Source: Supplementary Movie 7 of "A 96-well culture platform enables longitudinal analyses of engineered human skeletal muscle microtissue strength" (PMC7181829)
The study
The authors grow 3D human skeletal muscle microtissues from primary myogenic progenitors of muscle donors, in a fibrin-based gel held between two flexible posts in each well of a silicone plate (MyoTACTIC). They measure force and calcium in the wells and test drugs.

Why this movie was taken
It is part of the basic description of calcium handling in untreated microtissues. The muscle cells carry GCaMP6f under the muscle-specific MHCK7 promoter (green, brighter when calcium rises). Widefield epifluorescence, 4X objective, 37 °C, recorded at 11 frames per second and played 3 times faster. Three videos are said to make up the series: differentiation Days 7, 10 and 14, apparently one after another. Stimulation is by electrical pulses from two needle electrodes, with the field parallel to the myotubes. The legend's heading says twitch and tetanus (0.5 and 20 Hz), but its text gives only 0.5 Hz; which applies to each part is unsure. No clock or scale bar is visible in the first and last frames.

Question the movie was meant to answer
How does the calcium signal of the microtissue behave under electrical stimulation, and does it differ between culture ages?

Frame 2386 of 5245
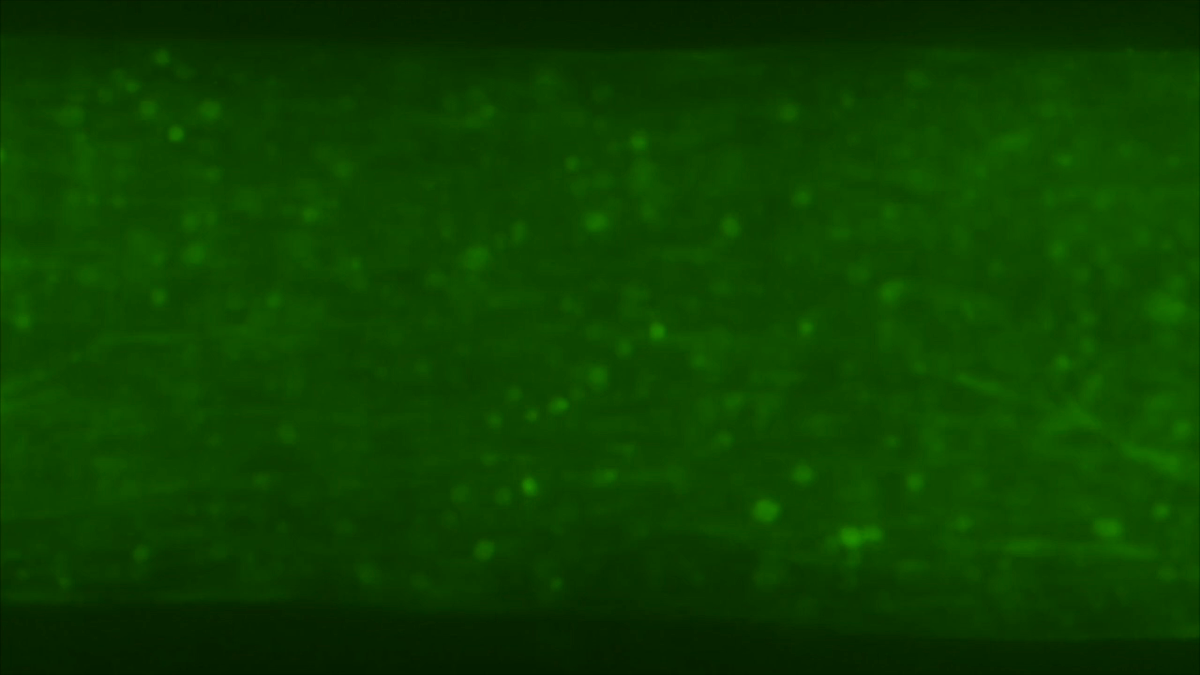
The tissue is a band of human skeletal muscle at differentiation Day 7: multinucleated myotubes, fused from donor progenitors, lie in a remodelled fibrin gel and pull between two posts outside this view. Tension along that axis normally aligns them, and faint lengthwise streaks here fit that, with a few fibres running obliquely.

In skeletal muscle generally, an electrical pulse depolarises the membrane, the voltage sensor Cav1.1 opens RyR1, and calcium leaves the sarcoplasmic reticulum to bind troponin and drive contraction. SERCA then pumps it back. Earlier in this film all three ages receive 0.5 Hz twitches, one calcium pulse every 2 s; the title cards just before this scene announce tetanus at 20 Hz and Day 7. At 20 Hz releases should fuse into a sustained rise. The experiment asks how well this machinery works, and whether it changes with culture age.

The myotubes now look to be at rest before stimulation: GCaMP6f is dim and fairly even across the band, with no tissue-wide flash. Scattered round bodies and a few short fibre segments outshine the rest. The round ones are probably unfused or dying muscle cells with raised calcium, but high reporter content or rounded shape could also explain them. Diffuse glow comes partly from out-of-focus myotubes.

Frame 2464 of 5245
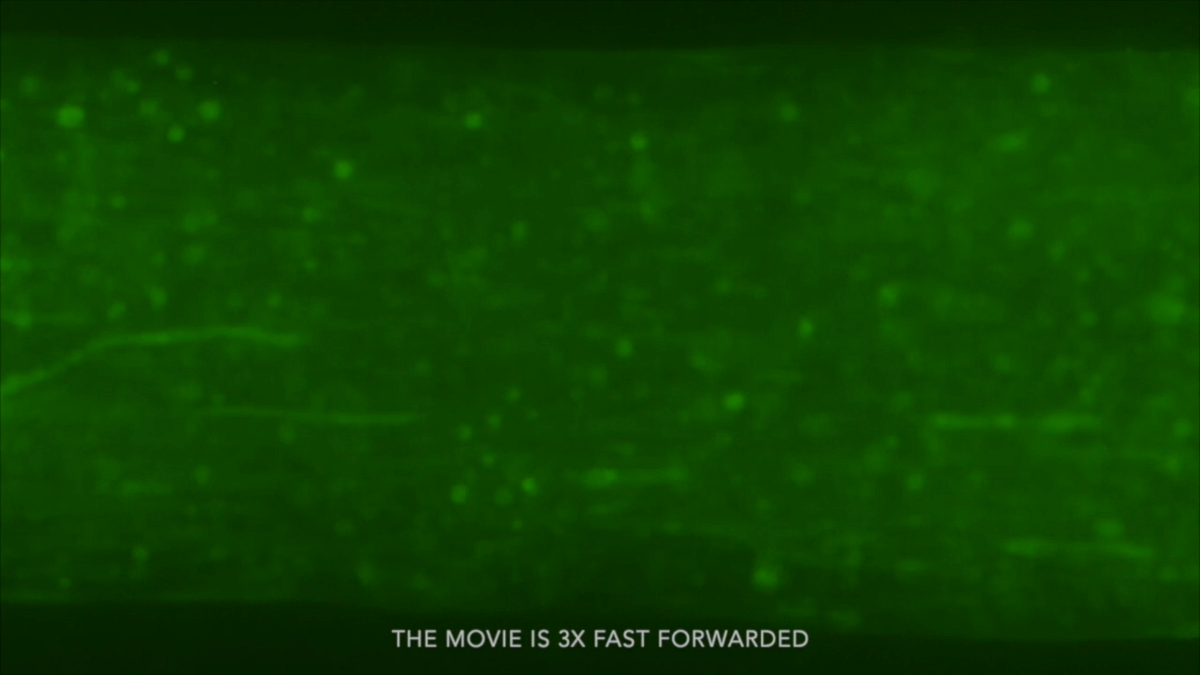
Single myotubes are raising and clearing calcium on their own schedules, while the tissue as a whole stays quiet. One long, gently curved myotube brightens in GCaMP6f along much of its visible length, dims, and is bright again now. Near the opposite end of the view, a lengthwise fibre lights up repeatedly, alternating with an oblique, branched-looking neighbour that is now dim. The band's average signal stays flat and the tissue does not change length, so this is spontaneous activity before the 20 Hz trains begin rather than a response to field pulses.

Brief membrane depolarisations or local leak from the sarcoplasmic reticulum are the likely causes; poor synchrony suggests little electrical coupling between myotubes.

Many round bodies also switch on and off in place, so these are probably living, mononucleated muscle cells with calcium transients. The few steadily bright ones remain ambiguous.

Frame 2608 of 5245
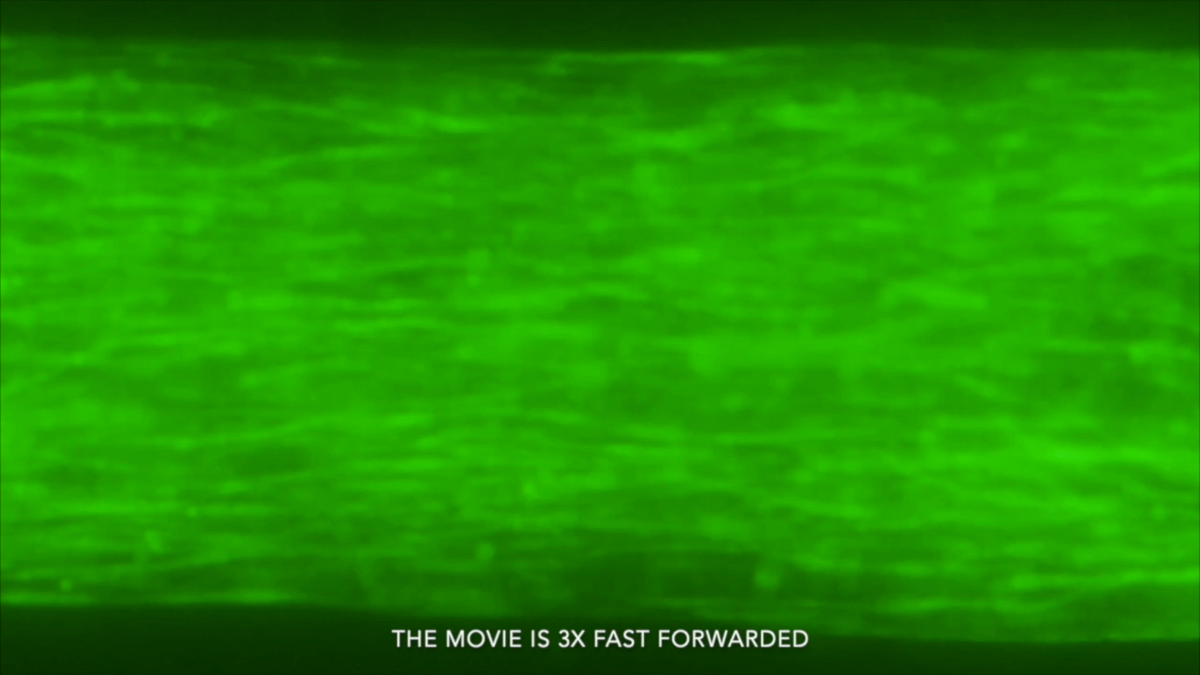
The myotubes switch from scattered spontaneous activity to releasing calcium together as the first 20 Hz train arrives. GCaMP6f climbs across the whole band within about a second, until individual fibres blur together, stays raised for about 3.6 s (timed against the 0.5 Hz twitches earlier in the film), then fades, and a second rise is just beginning. The round cells that stood out at baseline are largely swamped, so most of the aligned fibres can respond.

The field probably depolarises each myotube directly, which explains how poorly coupled cells fire together. The rise shows no dip every 2 s, so successive RyR1 releases have fused, as expected of a tetanus.

The tissue also contracts: fibres draw together along the axis by about 0.4% and spread sideways by almost 1%, then lengthen as calcium falls. Between trains the band remains about a fifth brighter on this display than before stimulation. Purified GCaMP6f releases calcium with a half-time of roughly 70 ms at 37 °C [PMC5138832], so calcium itself is probably still slightly raised.

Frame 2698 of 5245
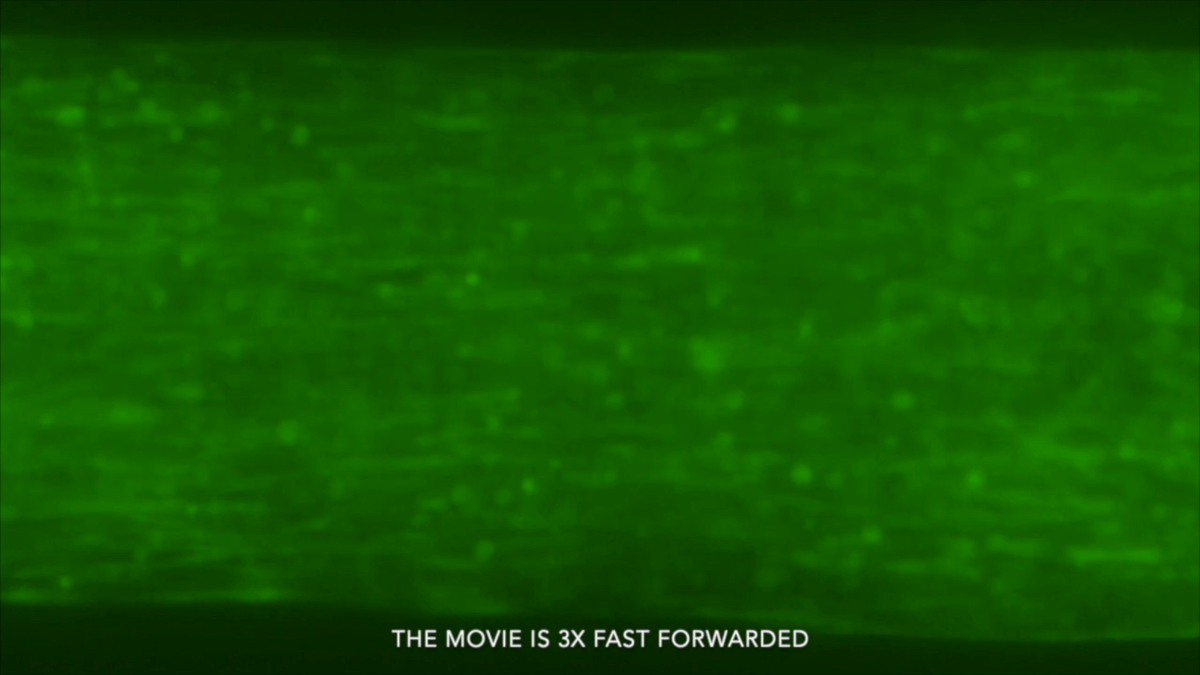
The myotubes hold their second tissue-wide calcium rise and then clear most of it. GCaMP6f climbs across the whole band, stays high and steady, then falls in step along its length until fibres are dim and separately visible. The fall is graded over about 2 s, as expected when RyR1 release stops and SERCA refills the sarcoplasmic reticulum; the reporter itself lets go of calcium far faster than this. The raised phase again lasts about 3.6 s without a dip, as expected of a fused 20 Hz train, and the band has not yet come down to the level it reached after the first train.

The peak is slightly lower than the first, and the tissue shortens by about 0.3% rather than 0.4%. This is the first hint that the response weakens with repetition.

As the fibres dim, round cells stand out again, and some are bright late in the decline but faint now while others appear. They therefore seem to cycle calcium on their own schedule, probably because these mononucleated cells are less tightly driven by the field.

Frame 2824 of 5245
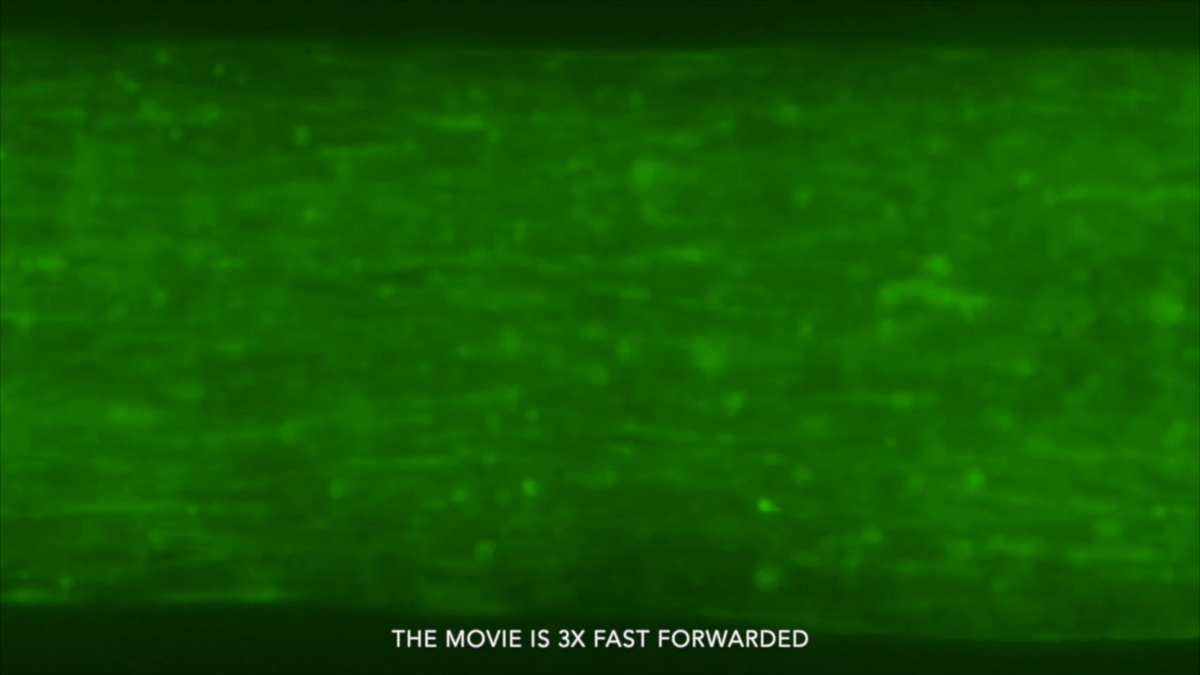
The myotubes finish relaxing from the second train, then fire together a third time and are now part-way through recovery, so the tissue can refill its sarcoplasmic reticulum and repeat the release. After a rest still about a fifth brighter than before any stimulation, GCaMP6f jumps across the whole band within half a second, stays high for about 3.3 s with fibres blurring together, and then declines over about 2 s. The rise is steeper than the fall, as expected if RyR1 opens quickly while SERCA uptake takes longer.

The peak steps down again, and the tissue shortens by only about 0.2%. Calcium and movement declining together suggest modest fatigue of release rather than fading of the reporter alone.

Between tissue-wide responses, single cells stay independently active: a short, curved fibre segment brightens, dims and is bright again now, and round cells flash at different moments. Spontaneous calcium release thus persists alongside the evoked response.

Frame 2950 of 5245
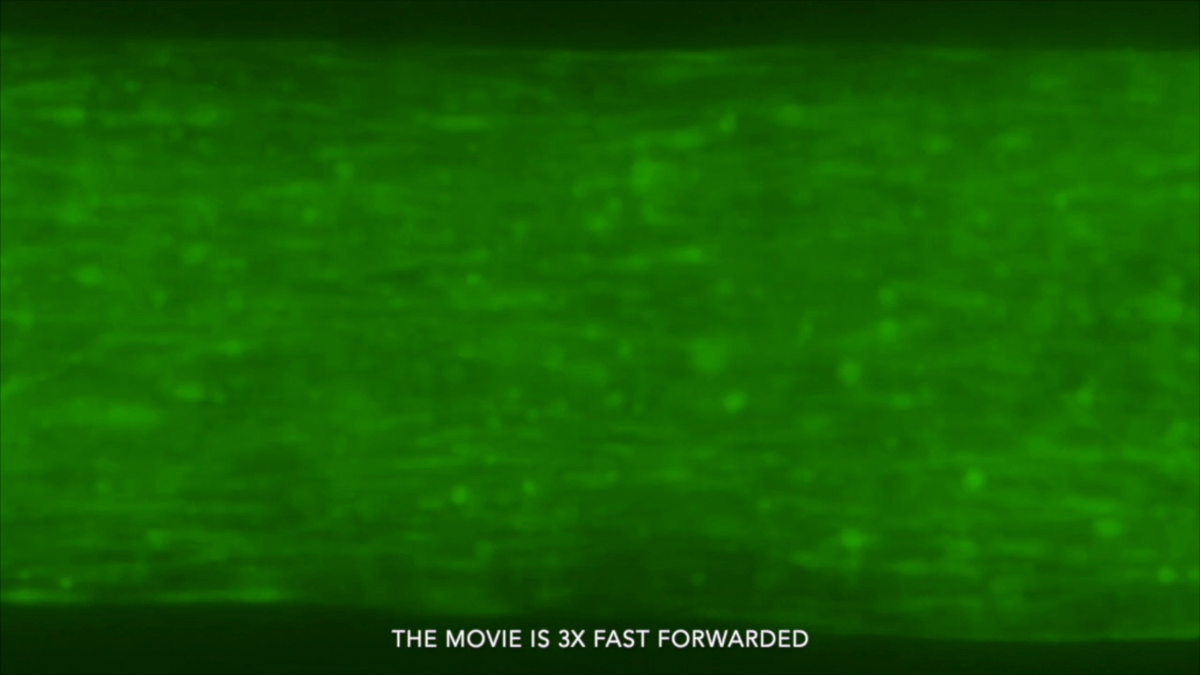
The myotubes release calcium together a fourth time, again as a tetanus. From a rest no deeper than the previous ones and still about a fifth brighter than before stimulation, GCaMP6f jumps across the whole band, holds an almost unchanged level for roughly 2 s with the same fibres bright, then drops steeply towards rest. Repeated RyR1 release outpaces SERCA uptake while pulses last, and SERCA takes over when they stop.

The plateau itself is steady, but it is lower than each of the three before it, and the tissue now shortens by about a quarter of a percent, little more than half as much as in the first train. Release probably weakens as trains repeat, through partial store depletion or less complete excitation. Bleaching of the calcium-bound reporter could add to the dimming but would not weaken the movement.

The band is still brighter than just before the response, a tail of calcium clearance. The short curved fibre segment, which flickered during rest, is not distinct now; it may be between spontaneous events or refractory after release.

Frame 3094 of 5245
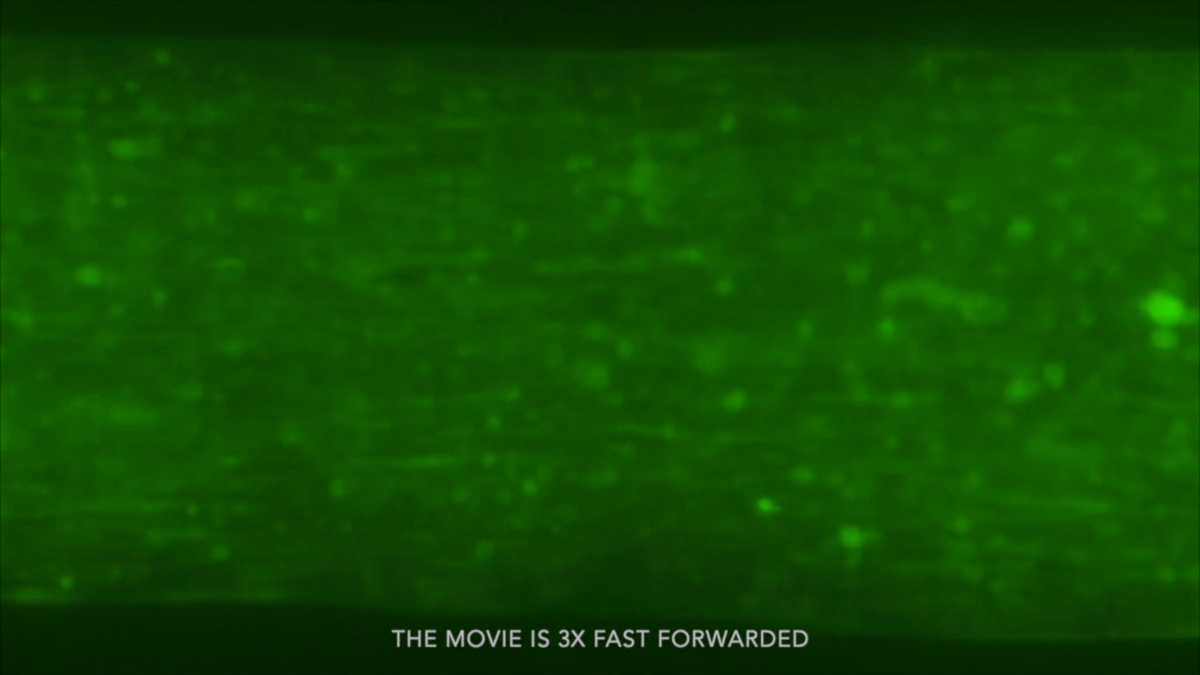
The myotubes mount a fifth tissue-wide calcium release and clear it, but it is the smallest so far. From rest, GCaMP6f rises across the band in about a second, a little more gradually than before, holds briefly, then falls over about 2.4 s. The slower climb and lower plateau, together with a shortening of only about 0.2%, fit release that weakens over repeated trains, although the stores clearly still hold enough calcium to drive the whole band. The fall remains slower than the rise, as expected if SERCA uptake limits recovery; the last slight dimming is the tail of that clearance.

The short curved segment lights up again during recovery and the rest that follows, is bright during the response and still stands out after its neighbours dim. Slower clearance or a fresh spontaneous release is likely. A round cell beside the aligned fibres is bright before the response, fainter just after it and bright again now, supporting independent calcium cycling.

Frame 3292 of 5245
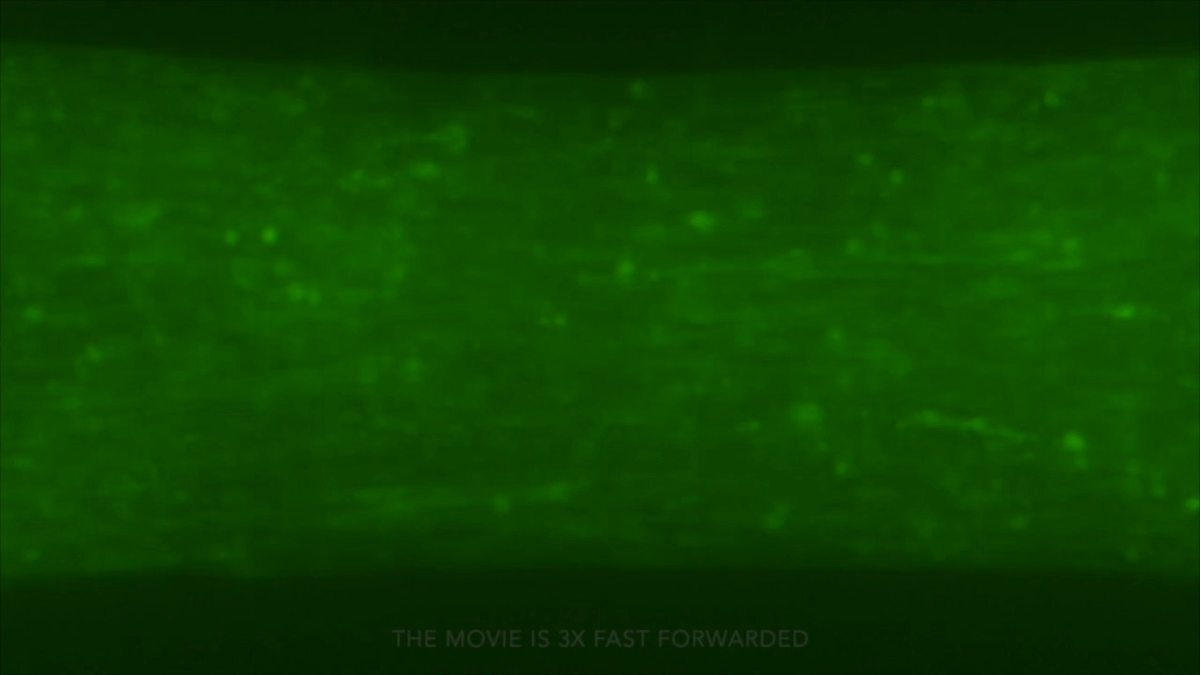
The recording moves to a tissue at differentiation Day 10, after five tissue-wide responses at Day 7. Before the cut, the Day 7 myotubes gave no further release. Their calcium kept easing down but still ended slightly above the level before stimulation. Single cells kept cycling: one large round cell went dark and brightened again, others flashed at different moments, and the short curved segment dimmed, brightened once more and dimmed, which is repeated release rather than one slow clearance.

The Day 10 myotubes also appear at rest, with GCaMP6f low and fairly even, apart from scattered round cells and a slender, wavy fibre. The band is narrower and slightly waisted, with fine lengthwise fibres. Myotube tension and gel remodelling probably narrow it with age, but a different tissue or viewing position could explain this too. Calcium handling cannot yet be compared between ages; that needs the Day 10 evoked responses.

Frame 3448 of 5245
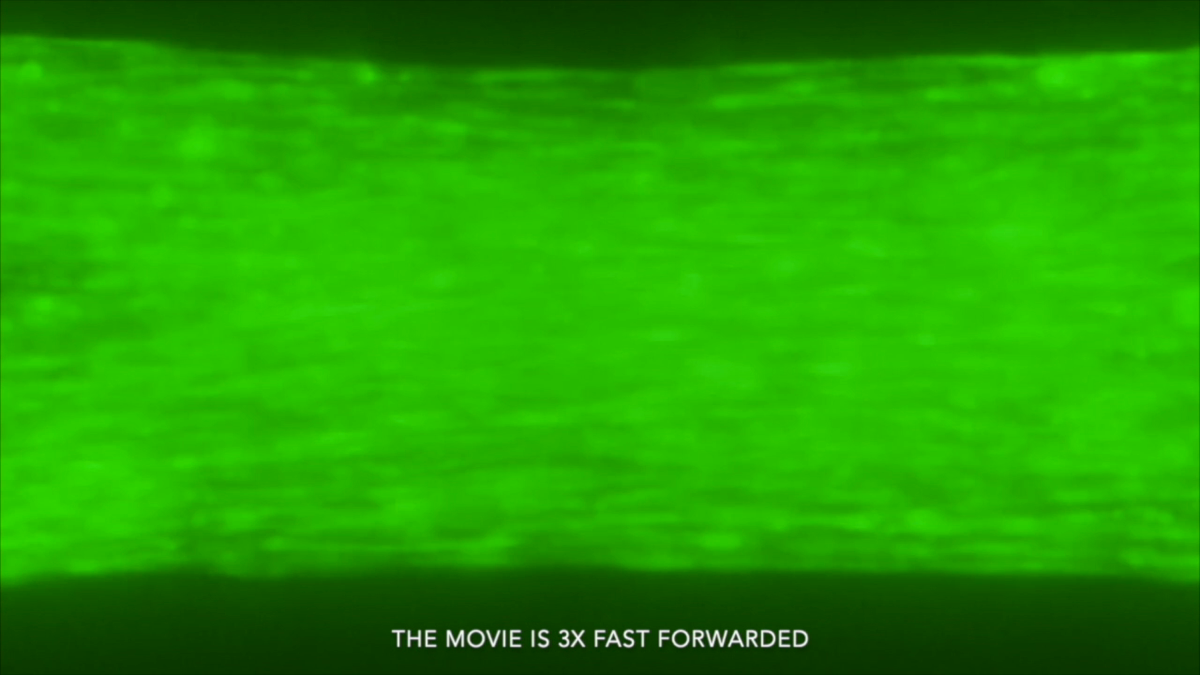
The Day 10 myotubes give their first tissue-wide calcium release under 20 Hz pulses and are now part-way through clearing it. GCaMP6f jumps from deep rest to near-uniform brightness within half a second, holds almost unchanged for about 2.5 s, then eases, so fibres reappear. The field has probably opened RyR1 in nearly all myotubes at once. A reporter or camera near its ceiling would flatten the peak.

The tissue visibly contracts: myotubes draw together along the axis by several tenths of a percent while the band spreads sideways by 2–3%, several times the sideways bulge seen at Day 7. It has begun to lengthen as calcium falls. This suggests that more of the released calcium now reaches organised sarcomeres, although different tissues are being compared.

As the signal falls, dense, parallel myotubes separate into brighter and dimmer strands, suggesting that they differ in SERCA uptake, reporter content or depth.

Before the response, a long fibre near one edge, a short segment elsewhere and several round cells brightened at different moments, so Day 10 cells also release calcium spontaneously. The wavy fibre stayed visible throughout that rest, more like persistently raised calcium or high reporter content.

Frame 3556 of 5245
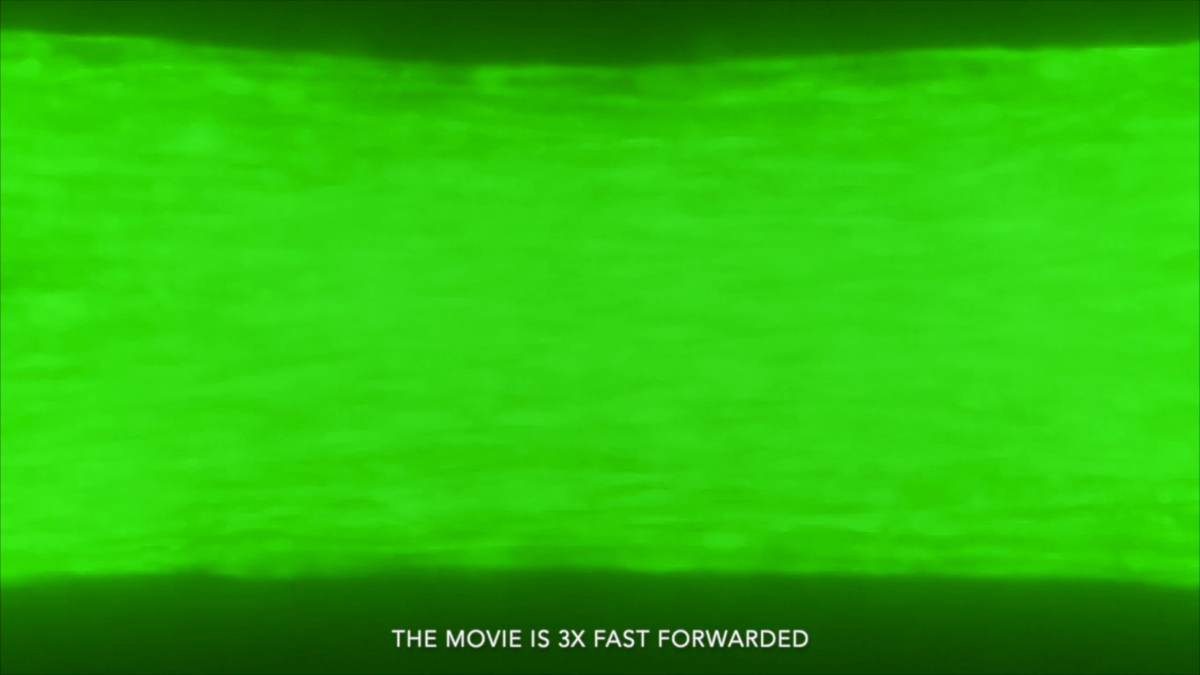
The Day 10 myotubes clear most of the first calcium release, rest, then release together a second time and hold it. Clearance slows as it proceeds: GCaMP6f loses most of its brightness in about a second, then fades in smaller steps and levels off about 30% brighter on this display than before stimulation. SERCA probably removes the bulk quickly, while slower uptake at lower calcium and calcium leaving cytosolic buffers make the tail. GCaMP6f unbinding is too fast to explain it, though its high affinity for calcium at 37 °C [PMC5138832] makes even a small residue visible.

The tissue lengthens by about 1% as calcium falls and shortens again with the second rise, bulging sideways by about 3%, so calcium and contraction follow each other.

At rest, a long, bent myotube lights up and is dim again by the next view, while lengthwise fibres and round cells brighten at different moments. The evoked release therefore does not abolish spontaneous activity.

The second rise reaches nearly the first level, which suggests refilled stores. Fibre contrast nearly vanishes, so a signal near its ceiling could hide fatigue or differences between myotubes.

